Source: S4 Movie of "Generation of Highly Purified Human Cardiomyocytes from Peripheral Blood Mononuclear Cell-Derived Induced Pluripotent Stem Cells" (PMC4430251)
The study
The authors reprogram T cells from the blood of a human donor into induced pluripotent stem (iPS) cells, differentiate these towards cardiomyocytes as floating aggregates using growth factors (bFGF, activin A, BMP-4), and test ways of separating cardiomyocytes from other cell types. One way is metabolic selection: feeding with glucose-free medium containing lactate.

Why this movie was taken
It documents a culture on day 35 after the start of differentiation. Cells had been through a first lactate selection in suspension, were dissociated and plated on a gelatin-coated surface, and are filmed before a second round of lactate selection. The culture may contain cardiomyocytes and other cell types. Single panel, greyscale transmitted light (appears to be phase contrast); no fluorescent marker, so cell types are not labelled. Scale bar 100 µm. 113 frames; frame interval and real duration are not stated. S3 Movie has the same caption.

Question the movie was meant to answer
What do the plated cells look like and do at this stage, and do all parts of the field behave alike?

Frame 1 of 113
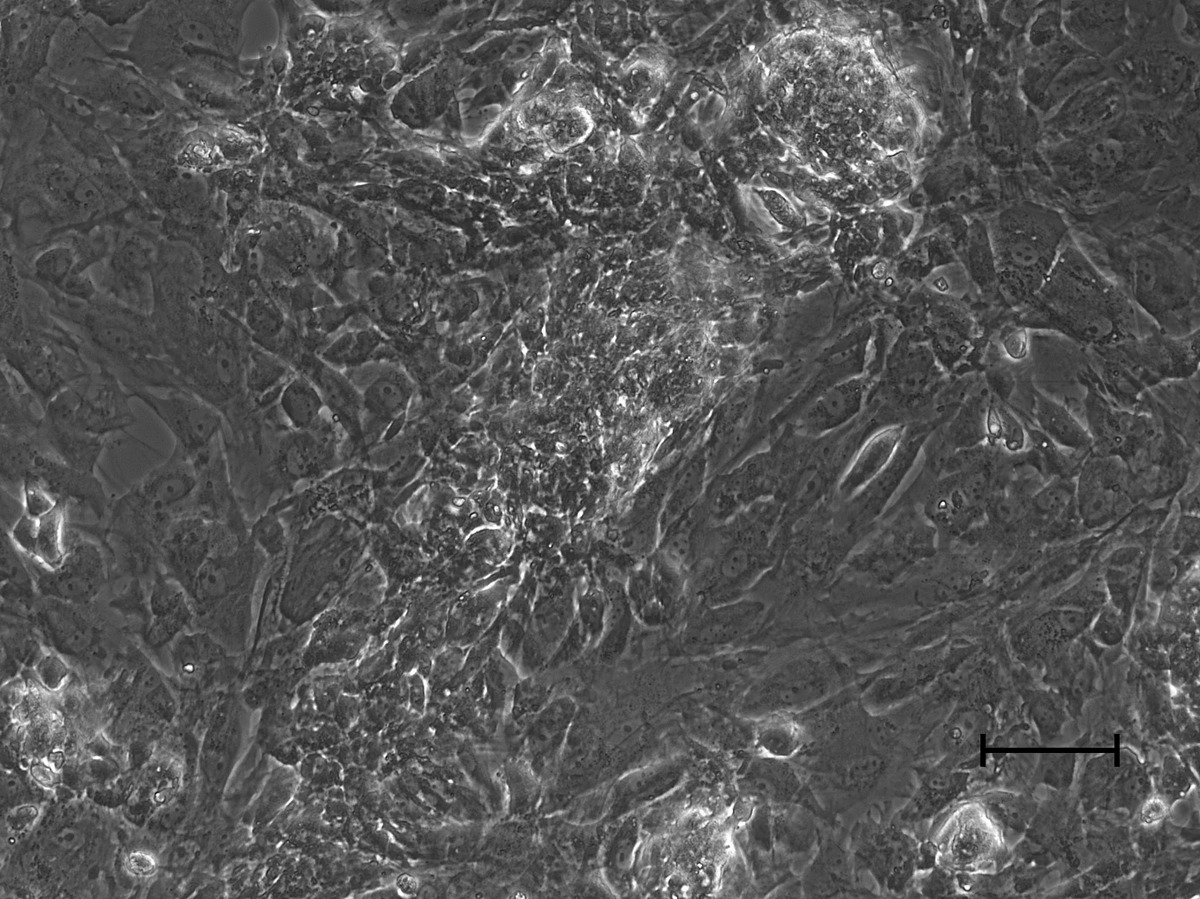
This culture is probably a mixture of cardiomyocytes and non-muscle cells that survived the first lactate selection and have re-attached to gelatin. In cardiomyocytes, an action potential admits calcium, the sarcoplasmic reticulum releases more, and the sarcomeres shorten; gap junctions pass the excitation on, so coupled cells beat together. Lactate selection exploits metabolism: cardiomyocytes can convert lactate to pyruvate and oxidise it in their mitochondria, whereas many proliferating cells depend on glucose. Survivors of other types can spread and divide once plated, which would explain the need for a second round.

The cells have settled into two arrangements. In the central tract and the rounded mounds, small, granular cells are packed closely and seem piled up, their borders refracting strongly. Around them, broad, thin cells lie flat, with clear nuclei and nucleoli, and some are drawn out into aligned, fibroblast-like strips. The compact clusters are the likelier cardiomyocytes, but this is a guess: phase contrast shows no sarcomeres here, and plated cardiomyocytes can also flatten.

One frame cannot show contraction. The movie will test which regions shorten rhythmically, whether separate clusters share a beat, and whether the flat cells contract themselves or are merely tugged by their neighbours.

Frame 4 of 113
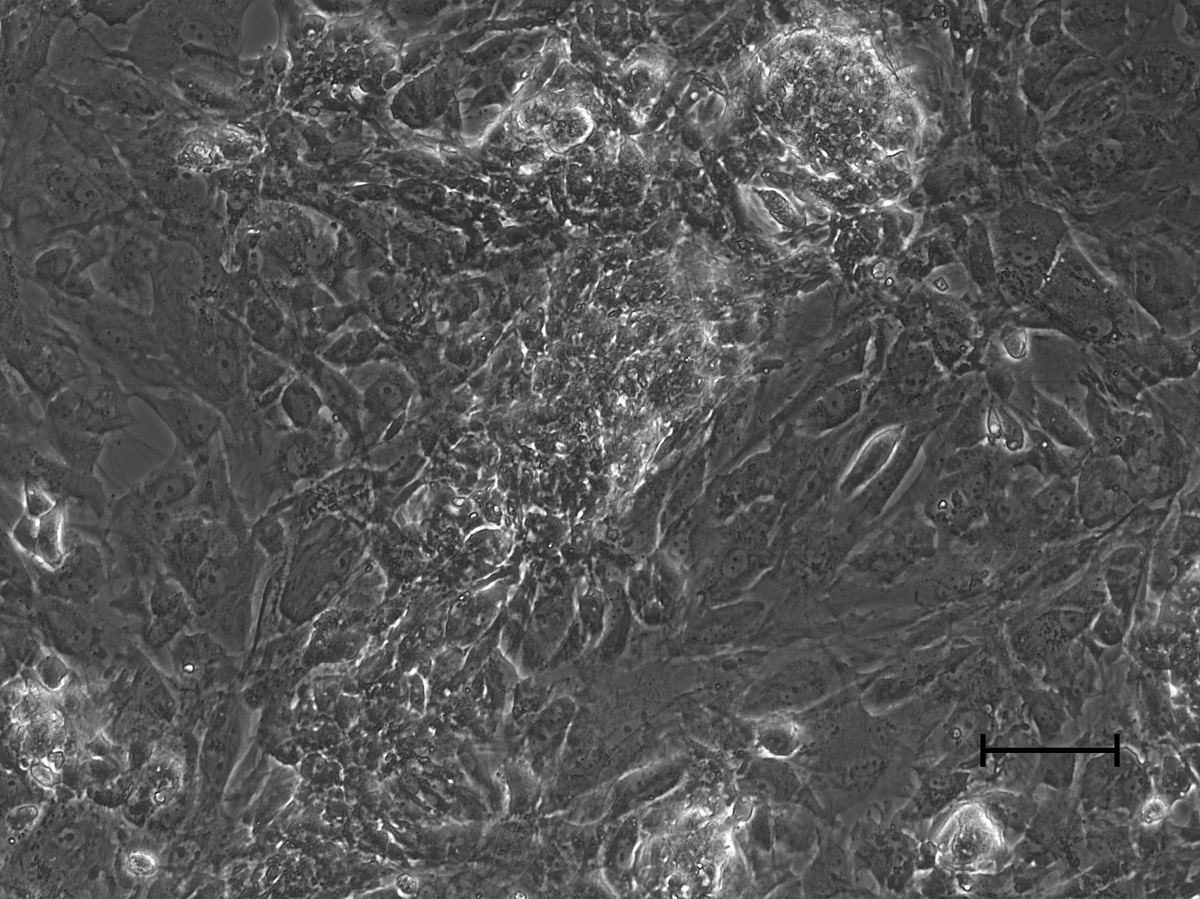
The compact tract probably remains relaxed or quiescent over this short interval. Its densely packed cells keep their spacing, with at most a slight wavering of their refractile borders that is too small to call a contraction. The mounds keep their outlines, and the flat cells alongside hold their edges and nuclei in place, so nothing is visibly pulling on them through their adhesions.

This does not count against the tract being cardiomyocytes. Known iPS-derived cardiomyocytes often beat spontaneously but spend much of each cycle in diastole, with cytosolic calcium pumped back into the sarcoplasmic reticulum or out of the cell and the sarcomeres relaxed. These frames could fall in such a pause, but quiescent cardiomyocytes or non-muscle cells would look the same. With the frame interval unknown, the pause cannot be timed; a coordinated inward shortening followed by recoil would be the decisive sign.

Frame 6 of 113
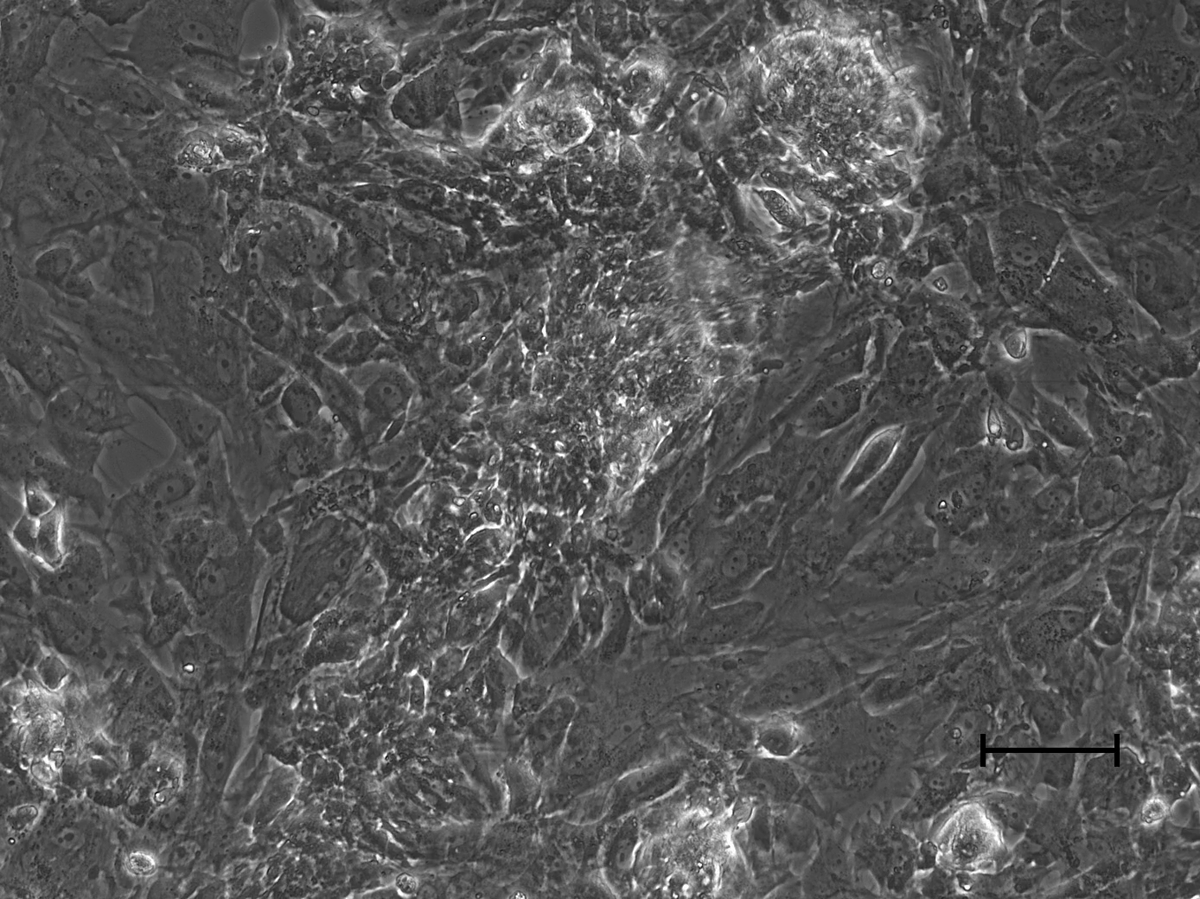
The compact tissue now begins to contract, and it does so along its whole length rather than in one place. At the upper end of the tract, beside the large mound, borders and granules smear into short streaks; the lower tract has also started to move, by under a micrometre so far. The large mound's interior loses its crisp granularity in the same frame, and the smaller separate mounds begin to shift too, though this is easy to miss by eye. Such streaking means that the tissue moved during a single exposure, much faster than crawling or spreading.

Sudden shortening shared by so many packed cells fits cardiomyocytes leaving diastole: calcium released from the sarcoplasmic reticulum would let myosin pull on actin. A start shared within one frame across the tract suggests that excitation reaches these cells almost together, probably through gap junctions. This strengthens the guess that the tract contains cardiomyocytes, but recoil and a repeat are still needed to show a beat.

The flat cells beyond the clusters keep their nuclei and edges in place. The sheet next to the tract is at most just starting to be pulled, by a fraction of a micrometre.

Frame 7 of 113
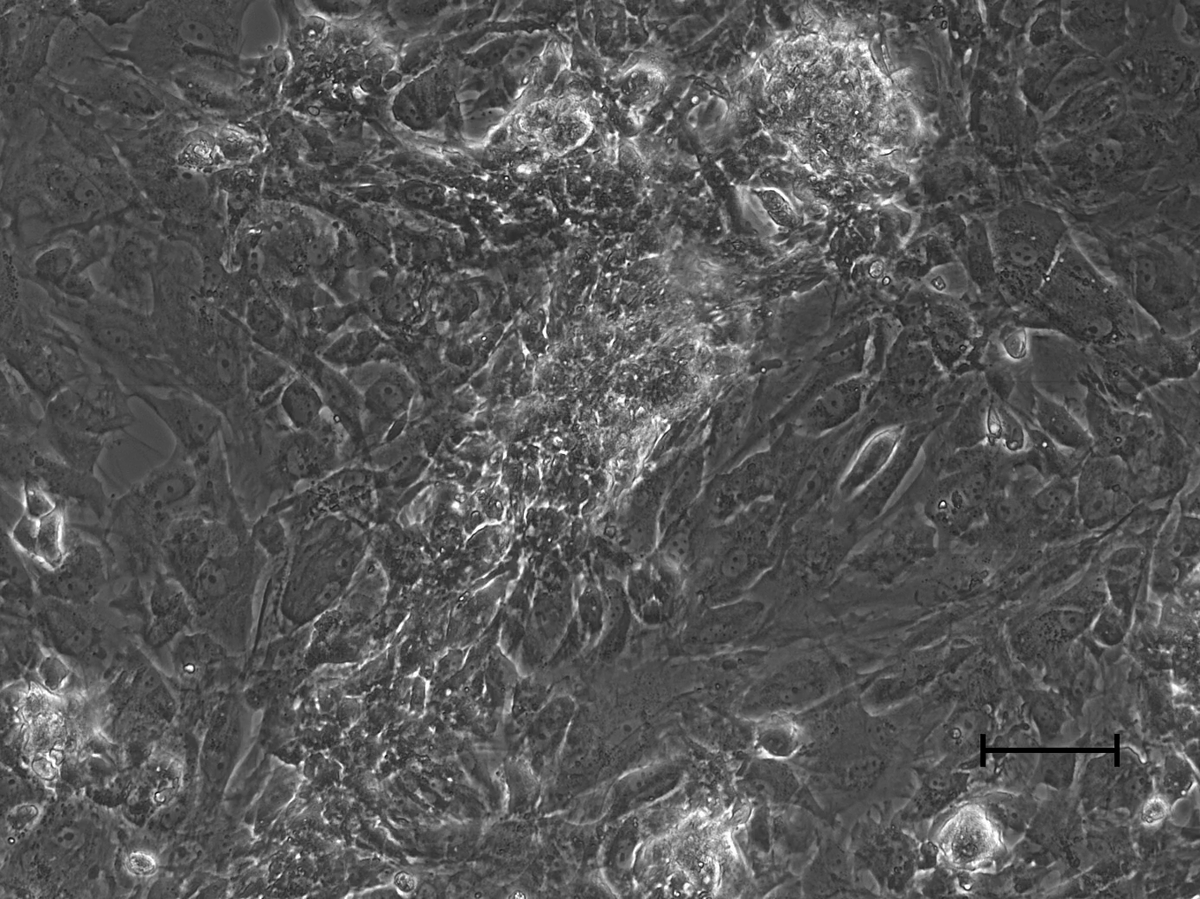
The contraction nears its peak throughout the compact tissue. The upper tract has moved about 5 µm and the lower tract about 4 µm, both toward the middle of the tract, so the tissue is shortening along its length rather than being shifted as a block. Most streaks have resolved into granules at new positions, so the cells have slowed. The large mound draws inward as well, and so do the smaller separate mounds, each by about 1 to 3 µm.

Upper and lower tract reach about the same fraction of their peak in this frame, so no travelling wave is seen. If electrical excitation spreads through gap junctions, it crosses the tract too fast for this frame interval.

A small dark body on the adjoining flat sheet is now about 2 µm nearer the tract, and a flat cell's nucleus a little farther out has moved about half a micrometre. The shortening tissue therefore pulls on its neighbours, probably through adhesions, and the pull fades with distance; the distant flat cells and the spindle-shaped cell stay still. Recoil is still needed to complete a beat.

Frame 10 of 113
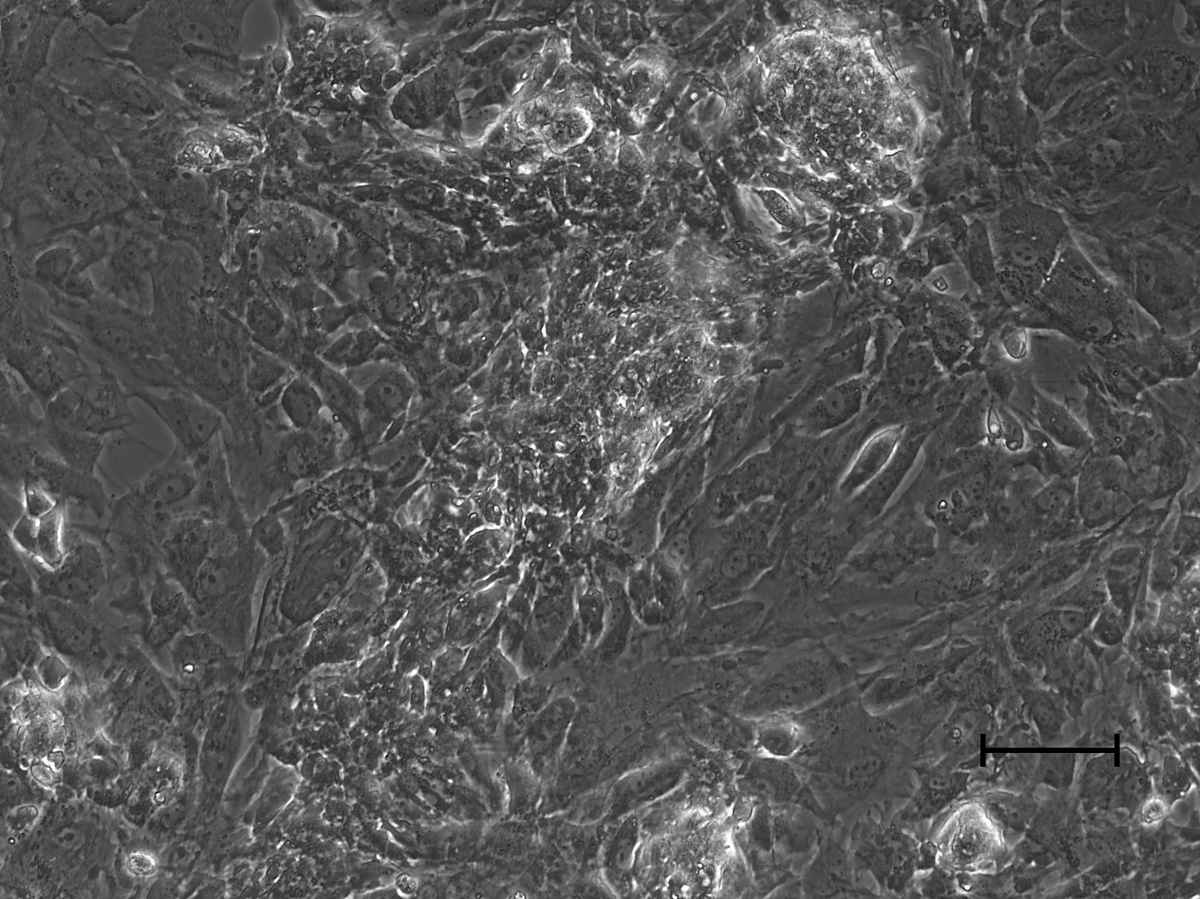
The contracting tissue has relaxed almost completely. The tract was still shortened just after the previous note, then recoiled over about two frames, and its granules and borders are now within a micrometre of their resting places. The dark body on the adjoining flat sheet has sprung back outward by about 2 µm, so the pull on the neighbours has been released. Recoil after a fast, shared shortening completes a beat and makes cardiomyocytes here considerably more likely. Presumably, calcium is pumped back into the sarcoplasmic reticulum and out of the cells, cross-bridges detach, and the stretched surroundings help restore length.

The bright borders of the lower tract give way to a darker, granular pattern. The large mound also darkens inside while its rim sharpens, as expected if a mound that bunched up during shortening flattens again.

The smaller mounds relax sooner than the tract: the one nearest the scale bar is nearly back at rest a frame earlier. Their contractions are shorter, perhaps because they are smaller or less loaded, or because their action potentials are briefer; the movie cannot tell.

Flat cells farther out keep their nuclei and edges still, so the field does not behave alike.

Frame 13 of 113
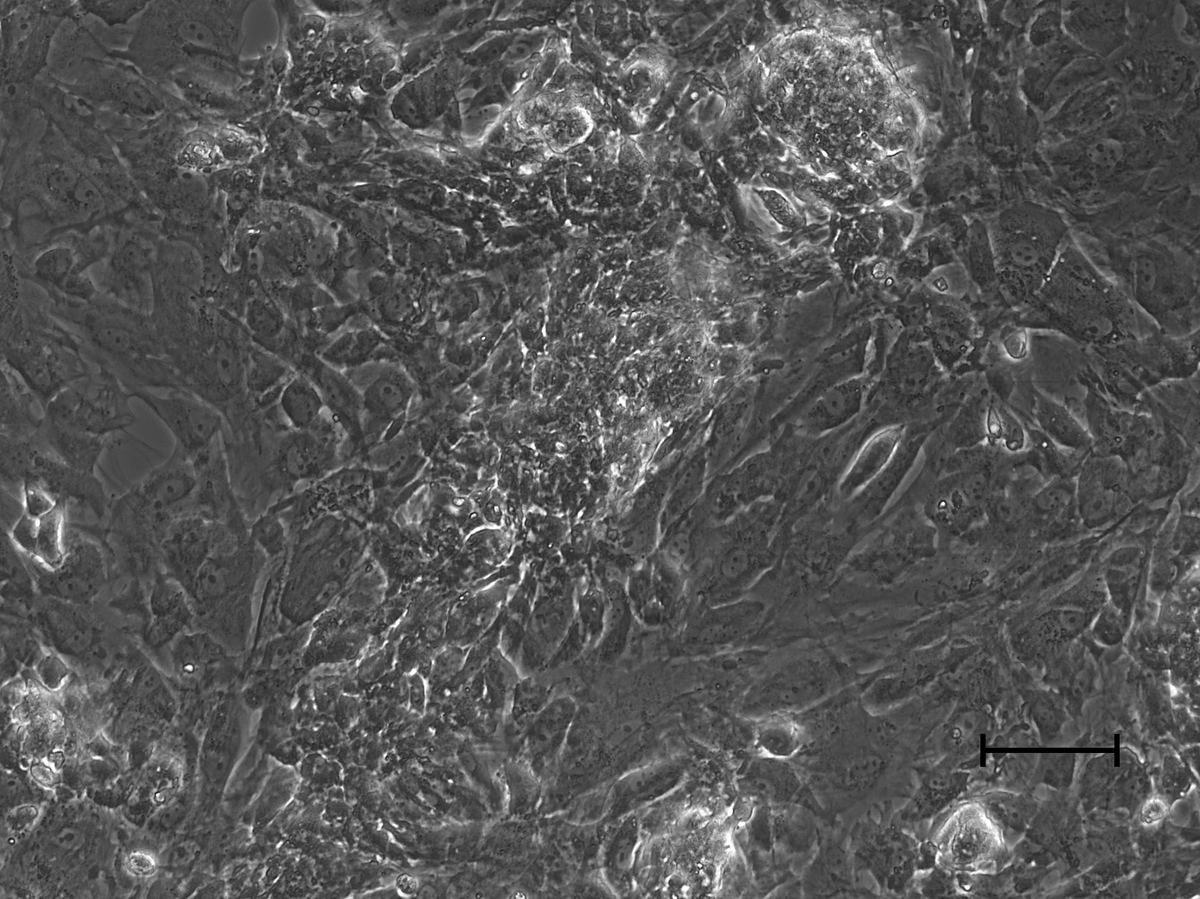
The beating tissue has finished relaxing and is now at rest. The last fraction of a micrometre of recoil is completed early in this interval, after which granules and bright borders keep their arrangement from frame to frame. The dark body on the adjoining flat sheet is back at the position it held before the contraction, so the earlier pull left no lasting displacement. The large mound and the lower tract have also stopped changing.

Because the cells have returned to their starting positions rather than stopping at a shortened length, this stillness is most simply diastole, with cytosolic calcium presumably low and few cross-bridges attached. One contraction and recoil could still be an isolated event; a second would show that the tissue beats. The flat cells farther out remain still, as before.

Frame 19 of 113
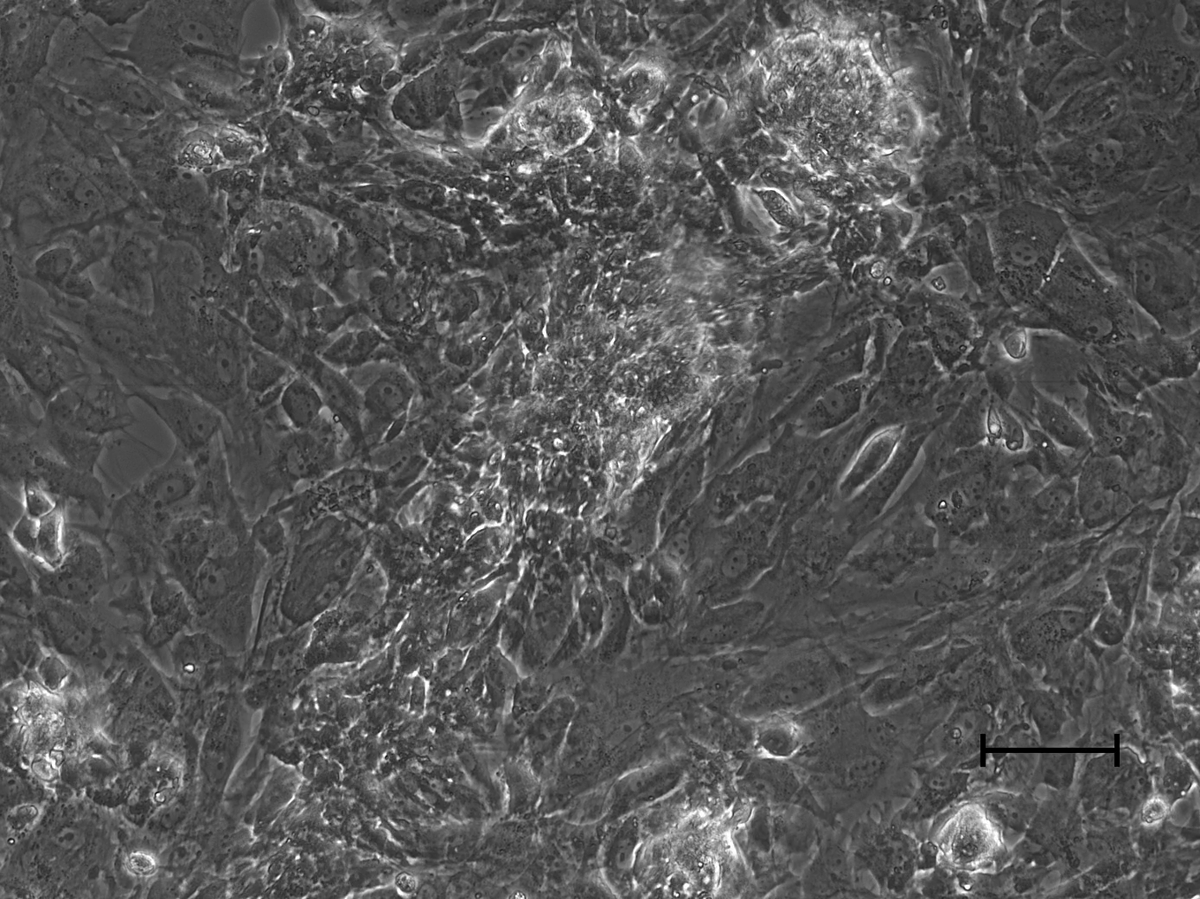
The tract fires a second beat. Its cells stay still until, within one frame step, the upper end beside the large mound smears into short parallel streaks, much as it did 13 frames earlier. The movement is inward: both ends of the tract shift by about 2 to 4 µm toward its middle, and the dark body on the flat sheet is pulled about 1 µm toward the tract. Abrupt shortening after a pause fits a spontaneous action potential and calcium release ending diastole, and the repeat strongly supports cardiomyocytes here. Two events cannot establish a regular rhythm.

The large mound's interior brightens and blurs in the same step, and bright cell borders reappear in the lower tract. The smaller mounds, separated from the tract by flat cells, contract in this step too. Near-simultaneous shortening of clusters that do not visibly touch fits electrical coupling through cells between them or out of view; pulling is a weaker explanation because the tissue between moves little.

The spindle-shaped cell and the distant flat cells keep their nuclei and outlines still. Flat cells next to the tract are dragged by about half a micrometre, so stillness is a matter of distance as well as cell type.

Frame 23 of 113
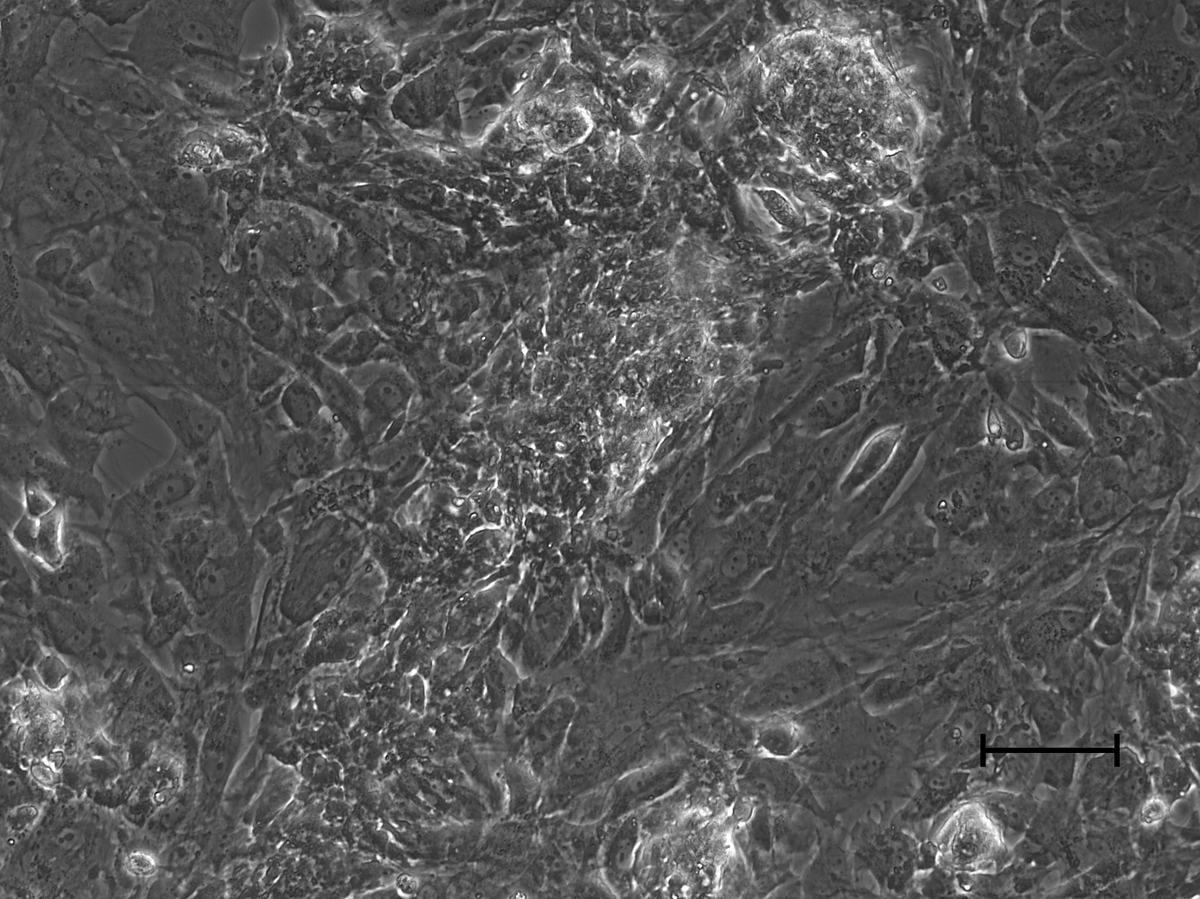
The beating tissue relaxes from its second beat. The tract stays shortened for a frame or two after the streaking, then its granules sharpen. The large mound regains a darker, crisper interior and a well-defined rim, while bright borders in the lower tract give way to the darker, granular pattern seen after the first event. The dark body on the flat sheet, held about 2 µm toward the tract at peak, is back at its resting place by the current frame. This return fits calcium being pumped back into the sarcoplasmic reticulum and out of the cells, so that cross-bridges detach and the tissue recoils. Shortening takes about one frame and recoil about three, the usual asymmetry of a twitch, in which calcium removal is slower than its release.

The tract and large mound relax over the same few frames, and the smaller mounds finish slightly earlier, so a shared start does not mean an identical twitch. The nearest flat cells are released by about half a micrometre, whereas the spindle-shaped cell and more distant sheet keep their positions throughout.

